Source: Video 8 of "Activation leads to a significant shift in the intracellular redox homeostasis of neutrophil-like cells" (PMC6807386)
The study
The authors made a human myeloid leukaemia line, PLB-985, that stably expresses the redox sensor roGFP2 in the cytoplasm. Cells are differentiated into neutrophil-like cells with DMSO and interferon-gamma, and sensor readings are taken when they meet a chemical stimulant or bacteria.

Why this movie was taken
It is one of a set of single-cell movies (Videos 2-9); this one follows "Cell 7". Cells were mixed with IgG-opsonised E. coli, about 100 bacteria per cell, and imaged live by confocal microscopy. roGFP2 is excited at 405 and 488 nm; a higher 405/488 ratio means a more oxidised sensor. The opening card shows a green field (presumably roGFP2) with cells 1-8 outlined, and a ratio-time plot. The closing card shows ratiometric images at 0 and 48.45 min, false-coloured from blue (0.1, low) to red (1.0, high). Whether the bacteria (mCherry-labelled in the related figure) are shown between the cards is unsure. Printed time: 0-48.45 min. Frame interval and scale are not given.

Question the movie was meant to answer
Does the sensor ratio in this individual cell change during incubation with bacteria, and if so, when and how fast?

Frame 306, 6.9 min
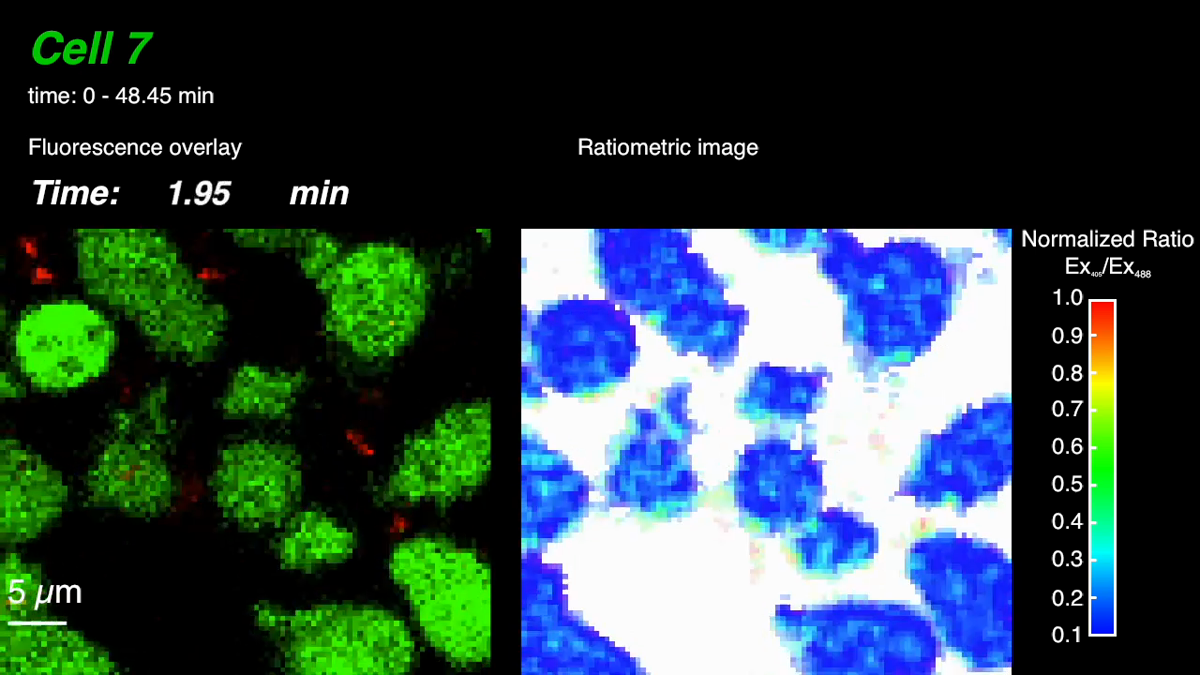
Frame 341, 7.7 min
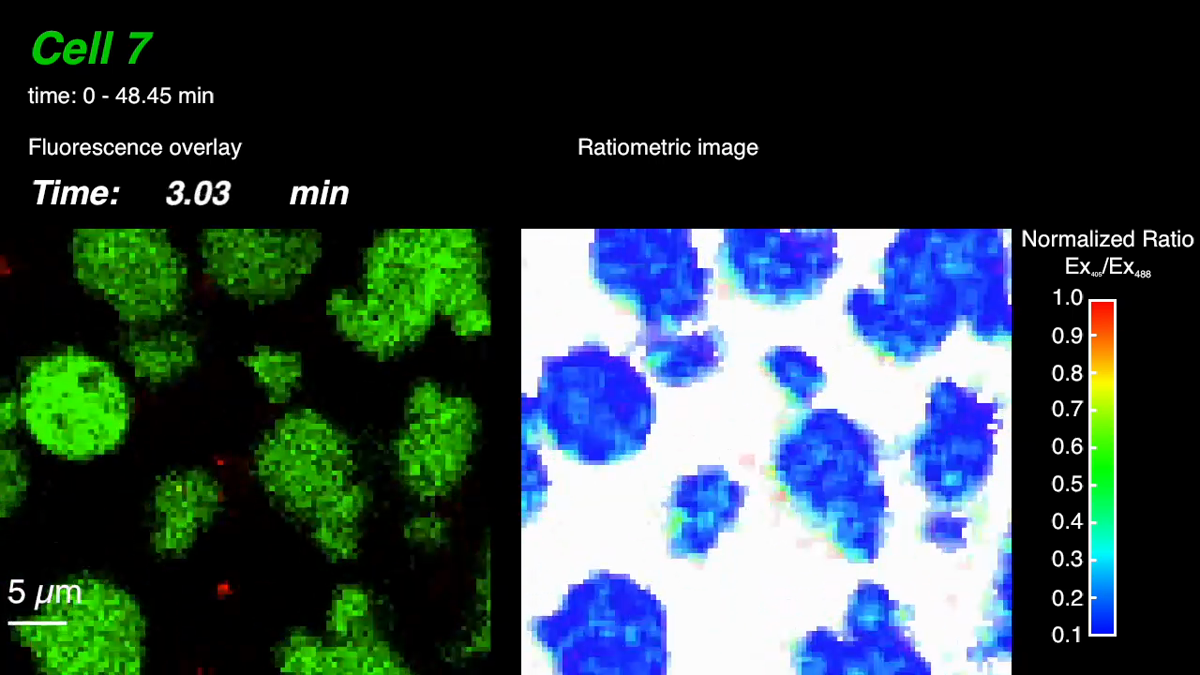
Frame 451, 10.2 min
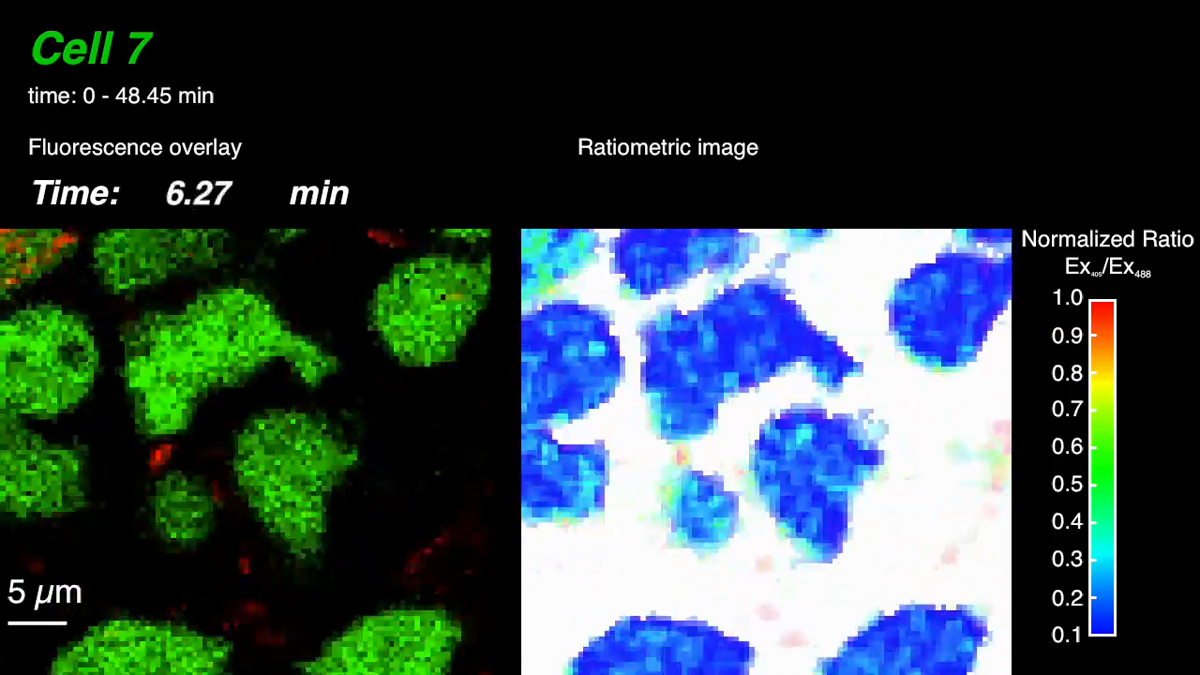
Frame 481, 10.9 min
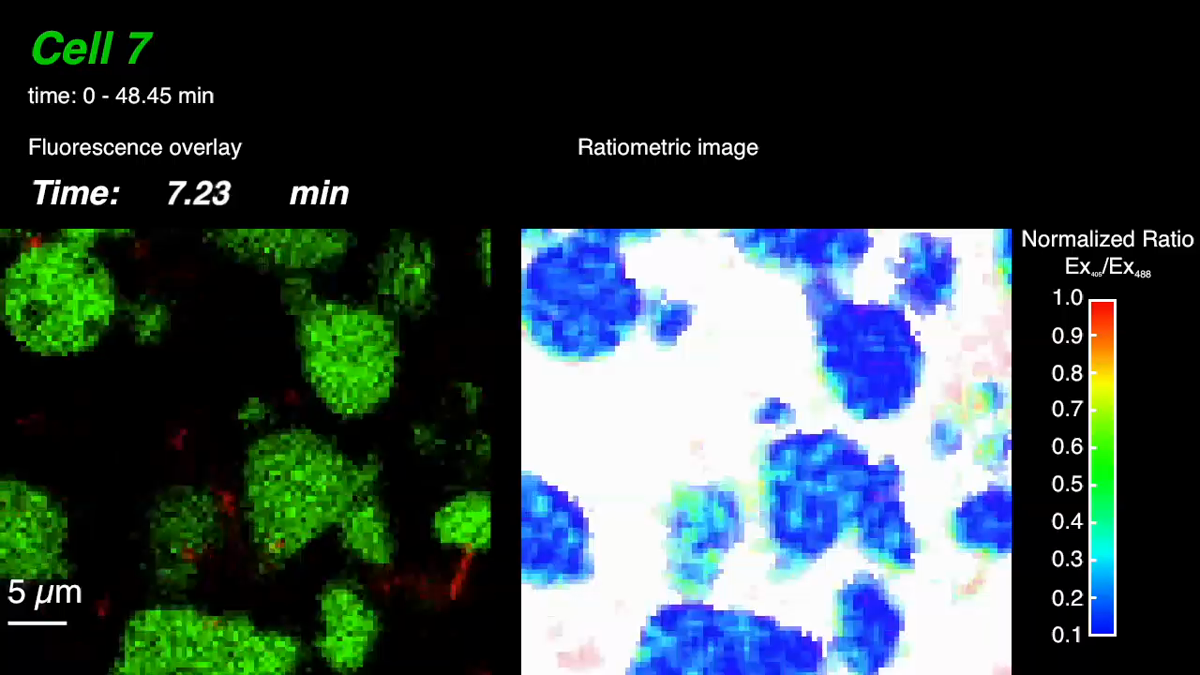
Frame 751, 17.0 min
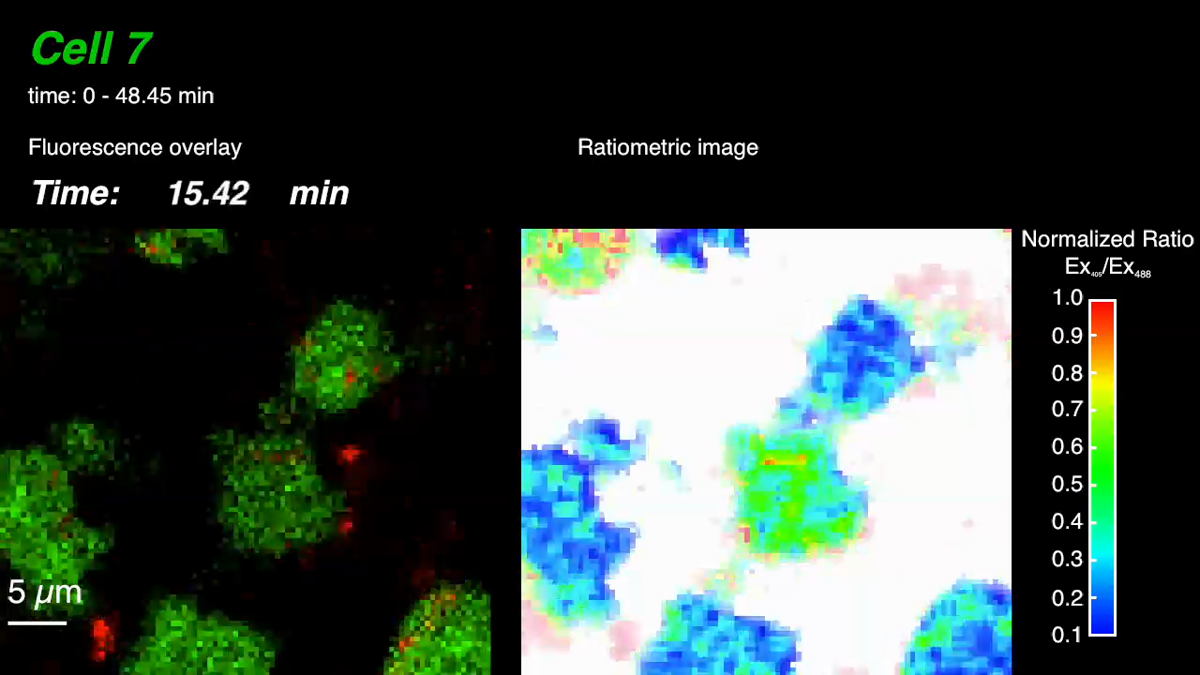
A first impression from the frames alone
Repeated bacterial contact leaves Cell 7 reduced; oxidation speeds up within about a minute of one apparent capture. Seen: Cell 7 meets mCherry bacteria from about 3.4 min and still reads about 0.1-0.25. It then reaches a process toward bacteria at its neighbour, shows a dark pocket edged with mCherry, and has a rod in its end by 10.4-11.3 min. The ratio moves from about 0.2 at 9 min to 0.3 at 11 and 0.4-0.6 at 15.42. mCherry covers only about 5% of the cell through the climb. Inference: enclosure rather than contact may be the trigger, and one or a few phagosomes may be enough to overcome cytosolic antioxidant capacity. The plotted rise begins slightly earlier, at 7-8 min, so a first unseen or smaller uptake is possible. One cell gives association only.

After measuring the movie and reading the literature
Cell oxidation starts before the apparent bacterial capture
In one filmed neutrophil-like cell, bacteria touched it for minutes before its interior began to oxidise, and that oxidation had already begun when it seemed to pull a bacterium off its neighbour, so the capture cannot be what first set it off.

Whether any bacterium was truly enclosed, and whether enclosure caused anything, cannot be tested here: there is one optical plane and no outside-only label. What can be tested is order in time.

Cell 7 is a neutrophil-like cell among IgG-coated, mCherry-labelled E. coli. The first reader saw it touch bacteria while reduced, then seem to capture one from its neighbour, after which oxidation sped up. The events are there. Its core ratio is 0.150 +/- 0.013 before 6 min, without slope, although bacteria touch it from about 3.3 min and at 5.1-5.5 min. At 9.66 min a cup-shaped mCherry outline joins its process to the neighbour; a rod is in the process by 9.9-10.1 min and in the cell's profile by 10.6-11.3 min. Slope goes from 0.020 to 0.042 per min around 9.9 min.

The causal reading is weaker. Onset is at 7.1-7.9 min, before the capture, and green intensity breaks at the same time. Whether there is a separate break at 10 min depends on the window: a smooth curve wins to 13 and 15.5 min, two hinges win to 16.8 min. Nor was this the first apparent uptake: mCherry sits in the lower tip at 6.6-7.35 min and in the body at 7.95-8.7 min.

One other cell could be tested. In Cell 1 a rod stays in the profile from 1.1 to 2.46 min at ratio 0.148, and the steep rise begins near 7.2 min, about 5-6 min after first apparent enclosure. Against this, the ratio moves slightly to 0.167 just after the rod, the fitted onset shifts to 6.5 min with longer windows, and a new punctum at 7.3 min could be the real trigger. Cell 6 cannot separate contact from enclosure.

So in Cell 7 (1 of 1) the capture was not the first trigger. That cytosolic oxidation follows uptake with a variable delay is possible from two cells. A fixed lag from contact or mixing also fits both, and other cells in view drift up at about the same time. NOX2 and antioxidant overload are inferred.

The paper already says oxidation follows phagocytosis, and Fig. 4 plots both onsets. The same group reports bacterial oxidation within seconds of phagocytosis, and phagosomal NOX2 grows after closure. What remains is the timing of host oxidation against single uptakes, which needs three dimensions and many cells.

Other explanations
1. The 10-min capture accelerates oxidation within about a minute. For: slope doubles after 9.9 min; second hinge 10.0 (9.2-11.8); two hinges win when fitted to 16.8 min. Against: a smooth curve wins to 13 and 15.5 min; slope keeps rising later; no repeat in Cell 1. About 20% for a contribution; under 5% as first trigger.
2. Fixed lag from first contact or from mixing. For: Cells 1 and 7 (2 of 2) start near 7-8 min; lag from contact about 4-4.6 min in Cell 7 and about 6 min in Cell 1; other cells in view drift up near 7.5-8 min. Against: some cells stay at 0.11-0.15 to 13.7 min, Cell 6 rises slowly (0.152 at 8-9.8 min, 0.231 at 14-17), Fig. 4 shows unsynchronised cells. About 30%; not excluded.
3. Optical: focus, bleaching, background or bacterial signal raising the ratio. For: dim edges and bacteria read high; green falls. Against: core values, low neighbours in the same frames, matching ROI plot in Fig. 4H. Under 5% for the whole rise.

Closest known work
Nearest: PMC5839695 (opened in passages). Same group, PLB-985 cells and E. coli; the sensor sits in the bacterium, which oxidises within seconds of phagocytosis while bacteria outside stay reduced. Same principle of enclosure over contact; different compartment.
PMC6807386 (source, opened): cytosolic oxidation after uptake, same cells; no per-event timing found.
PMC7751761 (opened in passages): phagosomal NOX2 in PLB-985 cells is not raised before sealing, is up 1 min after closure and more at 20 min; no cytosolic redox.
Abstract only: PMC12444860, about 12% of neutrophil phagosomes show pulsed PI3K activity; PMC6746390, conidia shuttle from neutrophils to macrophages.
Left as new: timing of host cytosolic oxidation against individual apparent uptakes, in two cells. None of checks returned such an alignment; searches covered openly licensed titles and abstracts only.

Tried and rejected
- Whole-component ratio: merged Cell 7 with its neighbour; replaced by a core disc.
- A sharp break at capture: smooth curve better to 13 and 15.5 min, worse to 16.8 min; unresolved.
- Field-wide display shift as the whole cause: other cells remain low in the same frames.
- Cell 6 as a clean test: red at its edge at 0.1-0.7 min and inside from 10.5 min with a slow rise that had begun earlier, by 8-9.8 min.
- Cell 3: starts at 19.5 min, already raised. Video 1: cells too small for uptake timing.
- Could not be run: 3D enclosure, outside-only label, event alignment in many cells, inhibitor at single-cell level.
- First script failed on syntax.

